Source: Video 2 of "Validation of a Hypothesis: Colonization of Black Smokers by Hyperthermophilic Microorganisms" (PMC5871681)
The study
The authors mix hyperthermophilic, flagellated Archaea with ground solids (lava or authentic black smoker material from a hydrothermal vent chimney on the East Pacific Rise) and use high-temperature light microscopy and electron microscopy to study how cells behave around these solids.

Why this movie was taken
It is one of a series recording single cells near particles. Wild-type Methanocaldococcus villosus was incubated with autoclaved black smoker fines for about 2 h, sealed in a glass capillary (inner height 100 µm) and filmed at its growth temperature, 80°C, with focus near the capillary bottom. It is a single greyscale, label-free view; objects above or below focus look blurred or ringed. Particles studied were about 3 to 20 µm across. The black arrow was added by the authors and points to a position on one black smoker particle. Magnification 400-fold, with a further two-fold enlargement. No scale bar or clock; frame interval not stated.

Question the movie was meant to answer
How do cells move and behave near the particle surface, particularly at the position marked by the arrow?

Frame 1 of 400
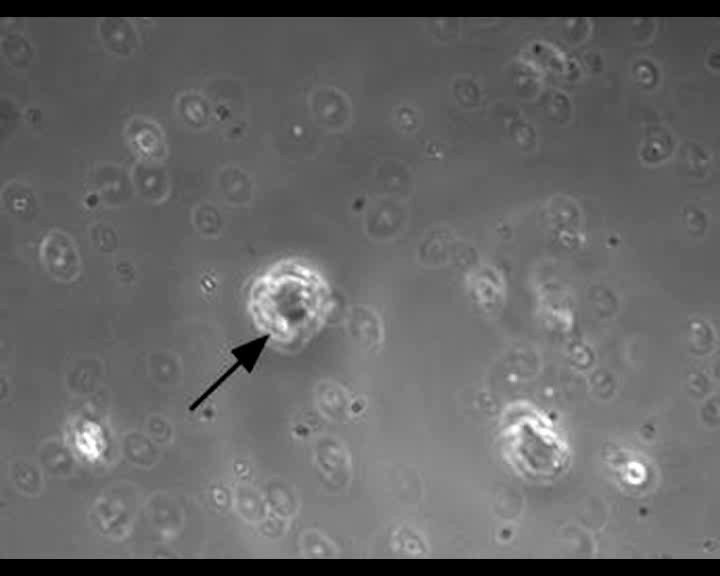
The system is a population of *Methanocaldococcus villosus*, a coccoid archaeon about 1 µm across that grows by making methane from hydrogen and CO2, placed among mineral grains from a vent chimney. From other work, each cell carries dozens of archaella, rotary filaments driven by ATP hydrolysis. They propel it at hundreds of cell lengths per second and also serve as adhesive fibres. Work on related hyperthermophiles describes fast, fairly straight runs and a slower zigzag near surfaces, interpreted as a search for a place to settle. For a vent archaeon this matters, because a cell that fails to hold the chimney wall is swept into cold seawater. The movie can therefore test whether cells pass the grain, scan it, or stay, especially at the arrowed site.

At this moment, mineral grains sit among many small bodies. The compact dark ones are probably cells near focus, while the faint ringed ones are cells or fines at other depths. A few dark bodies lie close to grains, but none can be clearly resolved at the arrowed site, where the grain's own bright, rough edge could hide one. After about 2 h together some cells may already be attached, but a single frame cannot separate swimming, attached and drifting bodies.

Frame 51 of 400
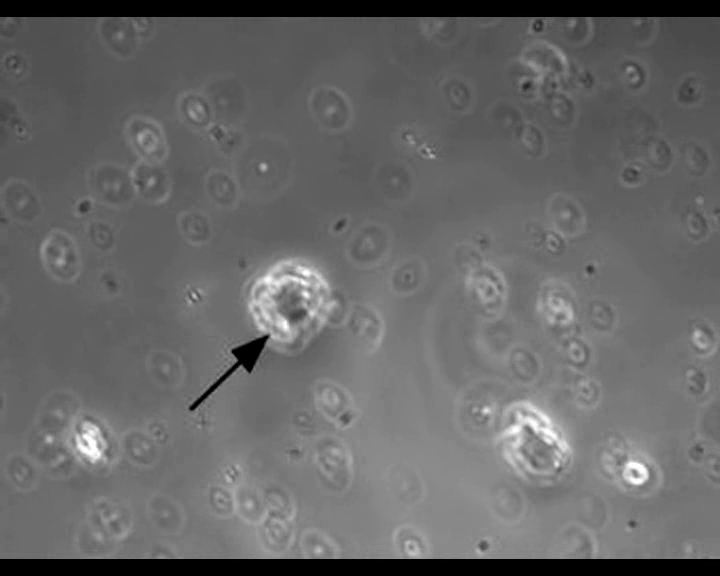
Over this interval most of the movement comes from the fluid, not from the cells. Many of the small bodies, both compact dark ones and ringed ones at other depths, shift the same way at a slow, steady pace. They cover unequal distances, as expected if a weak current, probably thermal convection in the hot capillary, carries layers at different speeds. None of the bodies that can be followed makes the independent runs or reversals expected from rotating archaella. The drifting dark bodies could therefore be non-swimming cells or mineral fines, so my earlier reading of them as probable cells is less secure.

A second group, including several ringed bodies and the main grains, holds its place against this flow, so these are probably resting on or stuck to the glass. One dark body beside the other large grain is lost against its edge, which does not show attachment. At the arrowed site no cell visibly arrives, leaves or scans the surface. A fast swimmer could still have crossed unseen between the sampled moments.

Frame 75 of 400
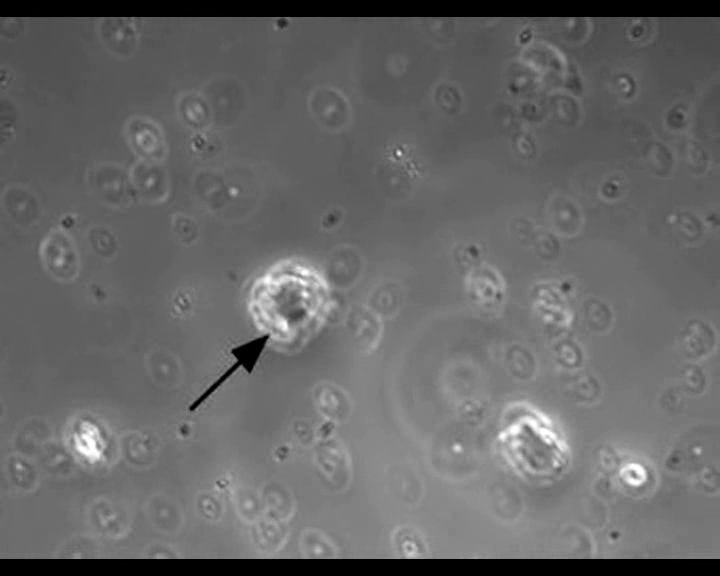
Passive transport still dominates, and the drift now looks like flow slowed by the capillary floor. Strongly blurred bodies, presumably higher in the fluid, travel farther than most compact dark bodies near focus, while the grains and many ringed bodies stay put. This strengthens the current explanation and argues against swimming, since rotating archaella would give cells individual headings and speeds. Small irregular steps on top of the drift are probably Brownian motion. Several dark bodies sharpen as they drift, including one near the arrow's tail, so they are probably changing depth.

One dark body glides to the edge of a stationary ringed body in the neighbouring cluster. It approaches at about the drift speed and has not been seen to stay, so this is overlap or a chance encounter, not attachment. At the arrowed site the grain's outline is unchanged and no cell visibly lands or leaves. A cell already held motionless there would remain hidden in the grain's bright rim.

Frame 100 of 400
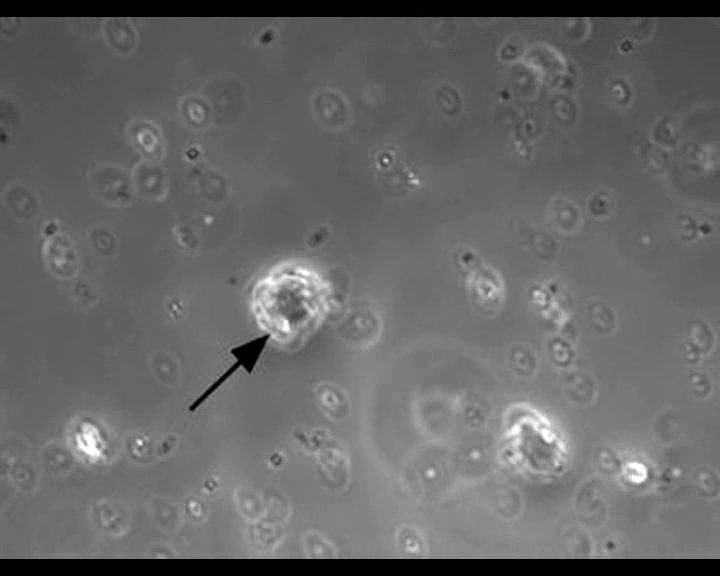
The fluid is still doing the carrying: dark and ringed bodies at several depths keep sliding in one shared direction, while the grains and many ringed bodies hold still. No body that can be followed turns back or runs ahead, so archaella-driven swimming is still not visible.

At the unmarked large grain, a bright, out-of-focus spot emerges from the margin and moves away. This looks like a cell detaching, but it keeps almost constant spacing from a similar spot that was already clear of the grain, so both are probably carried past at another depth. Similarly, two ringed bodies beside the arrowed grain come to overlap as one drifts across the other, without evidence of binding. A larger blurred body grows more distinct as it drifts, perhaps a mineral fragment settling toward focus.

The arrowed site shows no resolvable arrival, departure or scanning. Apparent contact or release therefore needs motion independent of the current, or sustained resistance to it.

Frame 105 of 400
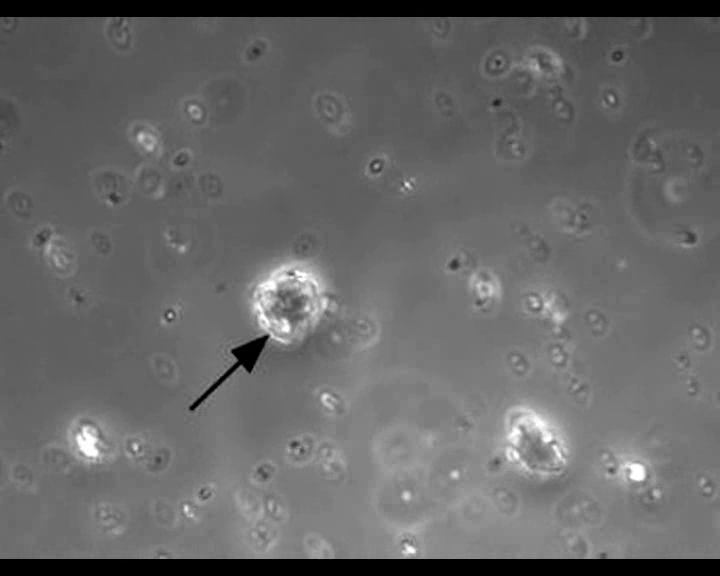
Cells and fines near the grains are still passive cargo, but the current carrying them suddenly surges: the moving bodies go several times faster than just before, all along the old heading. Cells steering for themselves would not accelerate together. The focus shifts toward the grain rims at the same moment and changes many ring patterns at once, so a disturbance of the capillary is a likely cause.

The surge pulls several contacts apart. Beside the arrowed grain, the two overlapping ringed bodies separate: one stays put while the other, with a bright centre, slides toward the grain with the current. At two other stationary ringed bodies, the dark bodies at their edges move off the same way. These overlaps were therefore passing encounters rather than lasting attachment.

A small dark body also becomes distinct at the downstream margin of the unmarked grain. It could be a cell released from the mineral, but it moves out with the drift, so it more likely passed behind the grain or was hidden by its halo. The two bright, out-of-focus spots outpace most dark bodies, as expected in faster fluid away from the floor. At the arrowed site no cell can be seen landing, scanning or leaving.

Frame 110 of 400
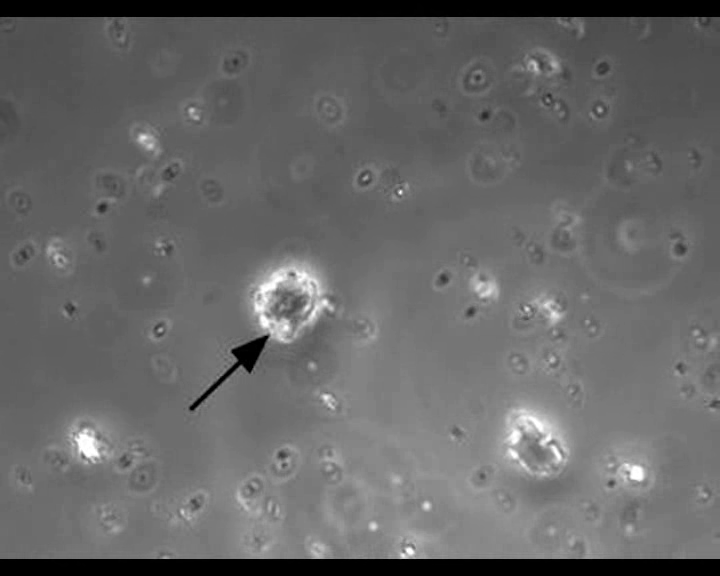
The current keeps sweeping cells and fines past the minerals, and close approach still does not lead to capture. The bright-centred body that was heading for the arrowed grain slips past its lower flank in even steps, without slowing or turning at the surface. It covers about twice the distance of most compact dark bodies, so it is probably in faster fluid above the focal plane and may never have touched the mineral.

The dark body at the unmarked grain's margin moves clear at the common drift speed, supporting passage over release. Another dark body separates in the same way from a stationary bright body between the two grains.

A small knob on the arrowed grain's flank, away from the arrow tip, does resist the flow. It could be an attached cell, but a mineral projection would look the same. At the arrowed site, no cell visibly arrives, scans or leaves.

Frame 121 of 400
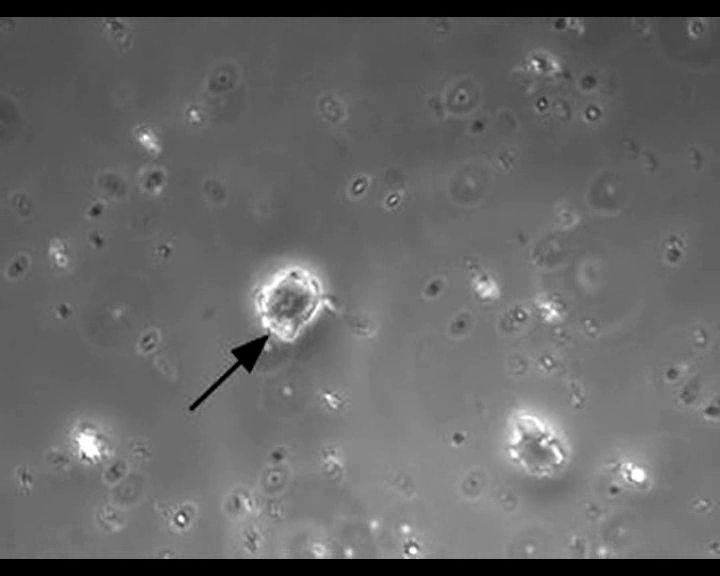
The first visible change at the arrowed site is probably a cell or fine coming into view as it passes the mineral, rather than a swimmer landing. A small bright body emerges at the grain's edge beside the arrow tip and creeps outward along the shared drift. A faint surrounding ring suggests it is out of focus, much like the bright-centred body that keeps moving away below the grain. Release of a cell previously hidden in the bright rim remains possible. If it stalls there while its neighbours drift on, that would favour attachment.

Elsewhere, the current still sets the pace, with no zigzag or sudden run. One dark body near the unmarked grain sharpens while barely moving, probably because it lies in slow fluid by the floor or is starting to stick. The knob on the arrowed grain's other flank holds fast and now looks like a thin spur, favouring a mineral projection over an attached coccoid cell.

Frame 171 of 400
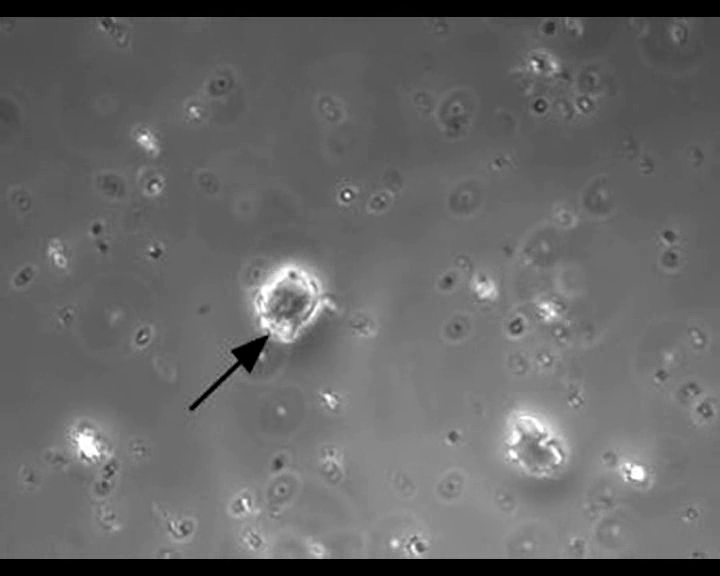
The current carrying the cells and fines fades and begins to turn, which explains the first bodies going against the old drift. Most moving bodies creep a little farther the old way, nearly stall, and then edge back. One dark body beside a bright fragment between the grains ends up moving slowly opposite to its earlier path, but it does so as the others turn, so flow rather than swimming is the simplest cause.

A dark body that drifts onto a stationary ringed body slows as they overlap, then holds its position. Weak adhesion is possible, but it stops as the surrounding fluid does, so the pause is not evidence of a grip. Near the same fragments, a barred, flickering shape appears and lingers at one spot. It may be a cell jittering faster than the camera resolves, possibly tethered, but an optical pattern is equally possible.

At the arrowed site, the small bright body first creeps farther from the mineral and then, as the flow turns, comes part of the way back. It follows the fluid in both directions, so it is drifting rather than attached. A second ringed body emerges at the grain's opposite upper margin, but its origin is hidden by the halo.

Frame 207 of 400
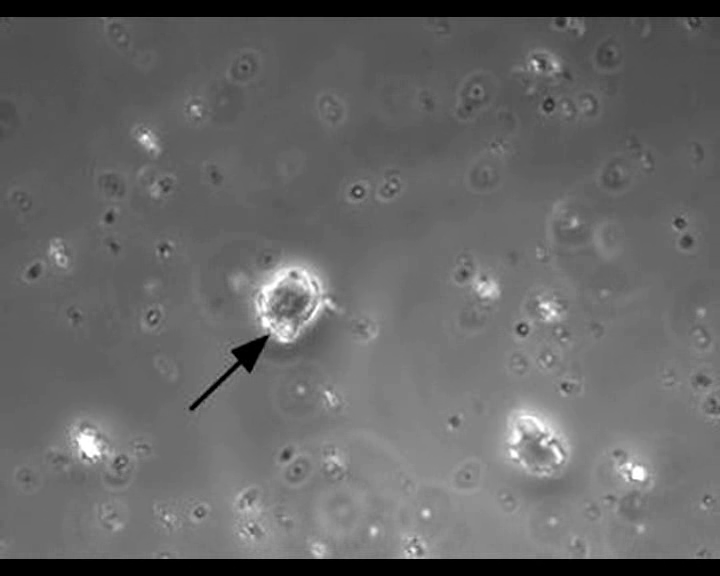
The current carrying the cells and fines has now clearly changed direction, as the weak turn of the last interval builds up: dark bodies and ringed bodies across the field move back roughly opposite to their first path, several times faster than when the flow was turning, while the mineral grains stay still. Cells steering individually would not turn together, so a shift in fluid flow, perhaps thermal convection, is the likeliest cause.

At the arrowed site, the small bright body creeps back along its course and merges with the grain's bright rim. It is probably carried there, and its disappearance does not show attachment.

A strongly blurred, bright-centred body does break from the common drift, probably a cell swimming above focus. It comes out of the halo at the grain's upper flank, moves off across the current, lingers, and returns in uneven, back-and-forth steps, keeping its out-of-focus appearance throughout. It can be followed from frame to frame as one body, so several passing bodies are an unlikely alternative. An irregular path that leads back to the same grain would fit a cell searching near the surface.

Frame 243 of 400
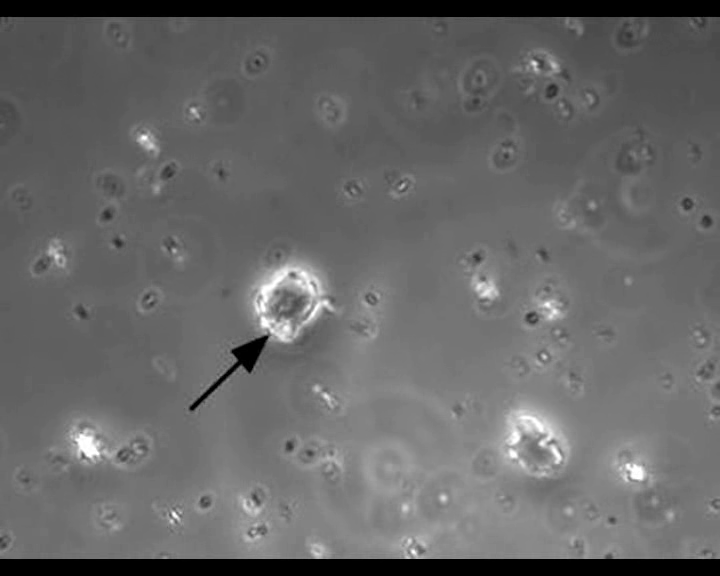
A cell probably makes its first visible independent passage around the arrowed grain. The blurred, bright-centred body suspected of swimming meets the grain's upper flank and is lost in its halo. A ringed body then appears at the opposite upper edge, bends down past the spur as a compact, sharper oval, and moves away. If these are one object, it covers roughly ten times the distance of most nearby dark bodies. Its bent path and continued speed near focus favour archaellar propulsion over faster fluid higher up, although flow deflected around the grain, or two separate objects, remain possible. It passes close to the mineral without being held, so this is inspection or chance passage, not attachment.

The remaining cells and fines continue along the reversed drift, some reaching stationary bodies without clear capture. At the arrow tip, the small body that merged with the rim does not visibly reappear; it may be retained there or simply hidden.

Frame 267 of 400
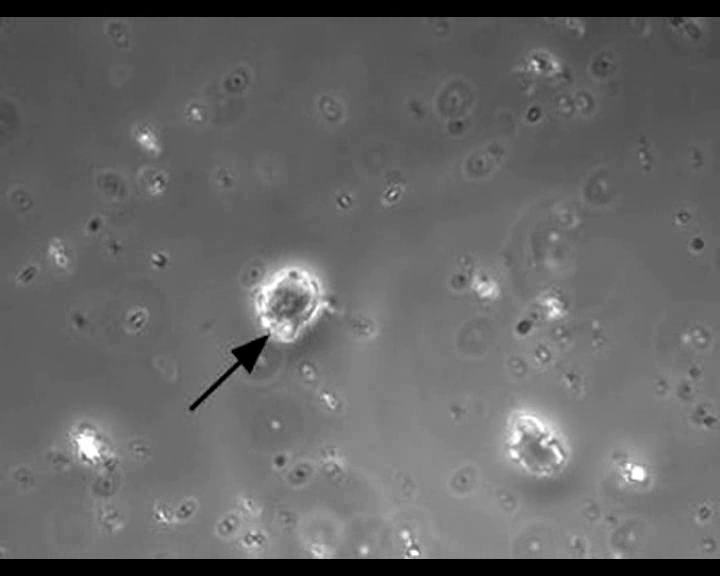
One cell now moves in a way the current cannot explain, almost certainly by archaellar propulsion. The compact oval last seen beyond the spur lingers there, crosses a stationary ringed body without being caught, then speeds up and curves back beneath the arrowed grain. It starts this turn while nearby dark bodies and bright out-of-focus spots are almost still. It then advances about one body length per frame, darts away from the mineral, doubles back toward it and veers again, while its neighbours keep one heading and cover far less ground. These abrupt changes of direction look like the start of the slow zigzag search described for related species. It has not touched the grain here.

The reversed drift stalls and then swings back to its original direction, faster than before, carrying bodies at all depths together, including a ringed one sliding along the grain's upper flank. At the arrow tip, the small body hidden in the rim comes out again with this flow and moves away, its wide ring intact. It was therefore a passive body drifting past at another depth and had not been retained by the mineral.

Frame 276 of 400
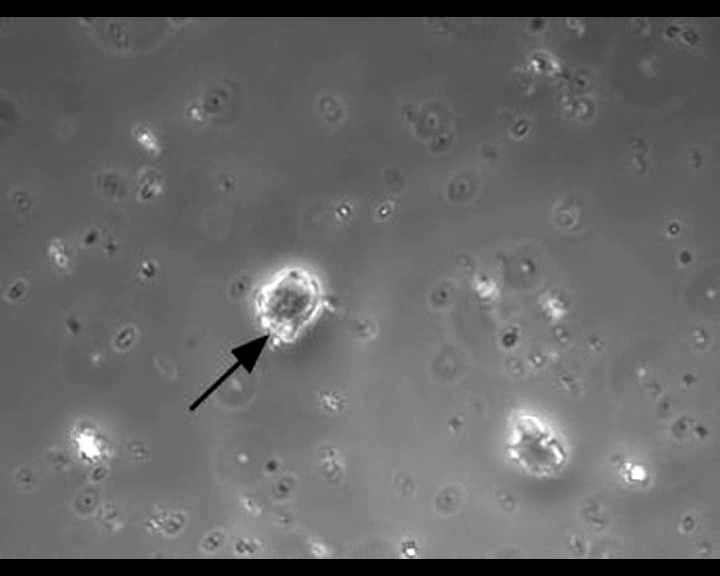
A swimming cell reaches the arrowed site, the first arrival there in this movie. The compact oval beneath the grain keeps zigzagging: it veers away from the mineral, turns sharply toward it, runs along below the edge, and finally turns in to the rim, where it ends as a small bright body at the arrow tip. It can be followed in every frame, and its steps of about a body length per frame cut across the drift that carries the neighbouring dark bodies, so archaellar propulsion and not passive delivery brings it in. Its contrast changes from ringed to compact and bright, as expected of a cell changing depth while it scans the surface, a behaviour known from related species.

The passive body that had been hidden in this rim is a different object: it is already farther out and still drifting away as the swimmer arrives. Contact is now probably under way, but adhesion is not yet shown, because the cell has been at the rim for only a moment. Staying put against the drift would favour archaella holding the mineral. Meanwhile, the ringed body on the grain's upper flank slides away with the current, so closeness alone does not secure it.

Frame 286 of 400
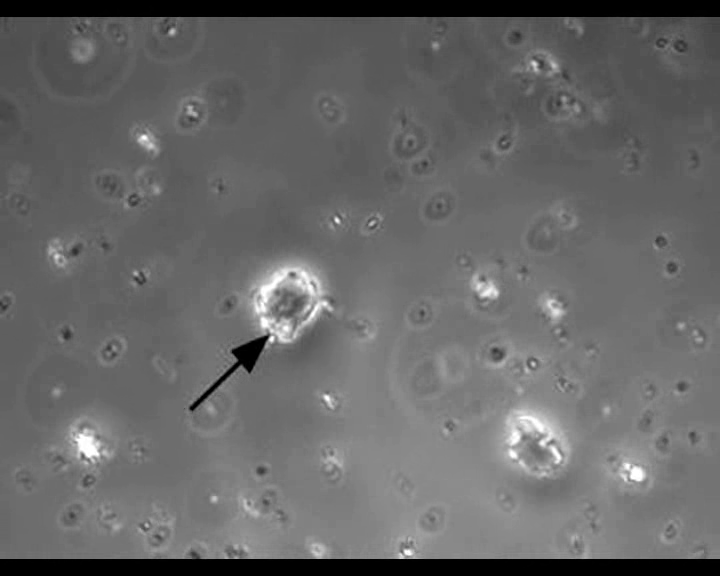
The cell that swam to the arrowed site has stopped there and now resists the current, the first sign that it is held at the mineral. It settles against the rim beside the arrow tip and then scarcely shifts, while many nearby dark bodies drift about a body length or more outward and bright, out-of-focus spots higher up travel farther. A swimmer that had merely arrived by chance should have been carried off or swum on. Archaella gripping the mineral surface would explain the arrest, as they serve as adhesive fibres in this species. Slow fluid sheltered by the grain, or active swimming in place, could also contribute. A mineral feature does not explain it, because the same rim, at this same focus, had no lasting bright point at that spot until the cell came in.

By contrast, the ringed body by the grain's upper flank keeps sliding away, and a dark body overlapping a stationary ringed body farther upstream comes free with the flow. Mere proximity thus remains insufficient for capture. The test is whether the arrowed body stays through a longer stretch of flow.

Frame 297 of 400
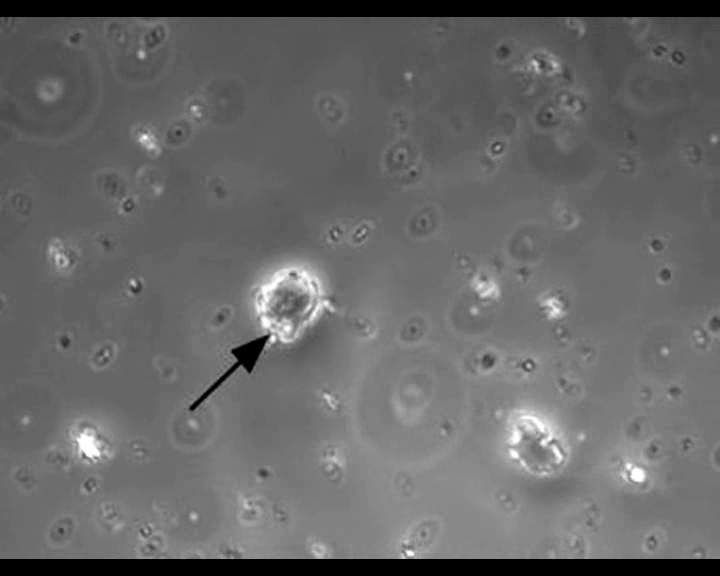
The arrowed cell passes a second short test of retention: it stays against the mineral at the arrow tip while the current keeps carrying its neighbours. Dark bodies close to focus move on by about a body width, and strongly blurred bodies higher up go several times farther, all along the same path. Chance overlap with a drifting cell is therefore unlikely, and archaella gripping the rim remain the best explanation. The cell is also very steady, moving by less than about a tenth of its width, no more than a fixed point on the mineral does, whereas free bodies of similar size jitter visibly. Slow fluid in the shelter of the grain would not stop that Brownian motion, so the cell is probably bound firmly, perhaps by several archaella, rather than swinging on one long tether.

The ringed body at the grain's upper flank continues sliding away, and a dark body upstream separates completely from the stationary ringed body it overlapped, again without capture. No cell makes a clear independent run here, as expected if the one visible swimmer is now the cell at the rim.

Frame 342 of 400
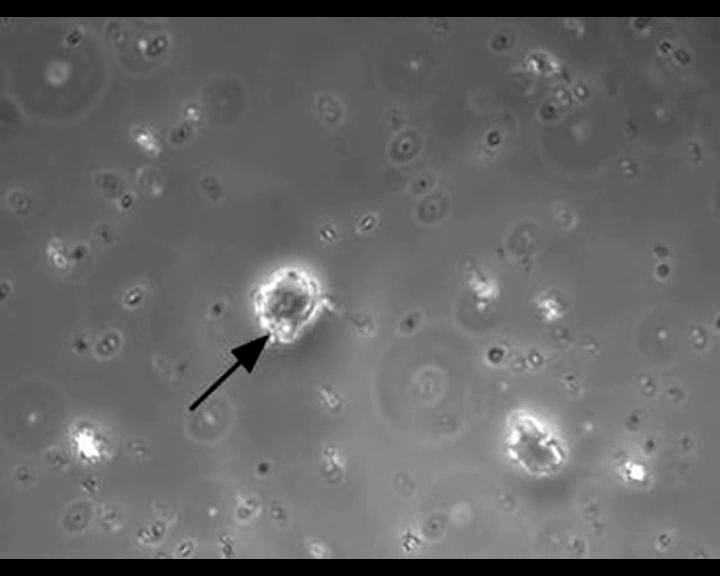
The fluid changes direction again, and the cells and fines go with it. Strongly blurred bodies higher up first continue along the old drift, then turn together and move back past their starting points, while compact bodies near the floor shift only a little and less uniformly, as slow flow plus Brownian motion would produce. A bright, out-of-focus spot closes on the unmarked grain's margin and then retreats, but it does so in step with this reversal, so the current explains it better than a cell inspecting and rejecting the mineral. Between the grains, a compact body pulls away from a ringed one; this is an overlap ending, not division.

The cell at the arrow tip holds its place through the turn, consistent with archaella gripping the rim. The new flow presses it toward the mineral, so the stronger evidence remains its earlier resistance to the outward drift. No other cell visibly swims.

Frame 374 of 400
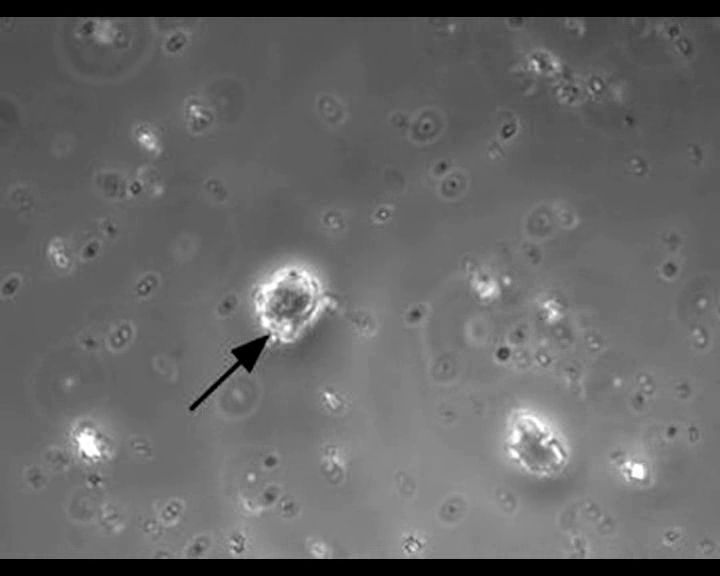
The returning current now carries the cells and fines steadily in one direction, with no visible reversal or independent swimming. Strongly blurred bodies higher up travel several times farther than compact dark bodies near the floor, as expected in sheared flow, and the mineral grains stay still. A dark body beside the arrowed grain creeps closer at the slow floor pace, so its approach looks like delivery by flow rather than a search.

Between the grains, a small dark body becomes visible beside a larger one and separates slightly. This could suggest division, but its changing focus and the shared drift make a passing body more likely. A bright spot below a fragment also appears to pass it and emerge on the other side, without capture.

The body at the arrow tip remains in place. Archaella may still be holding it, but this flow pushes toward the rim, so the interval adds persistence rather than a strong test of adhesion.

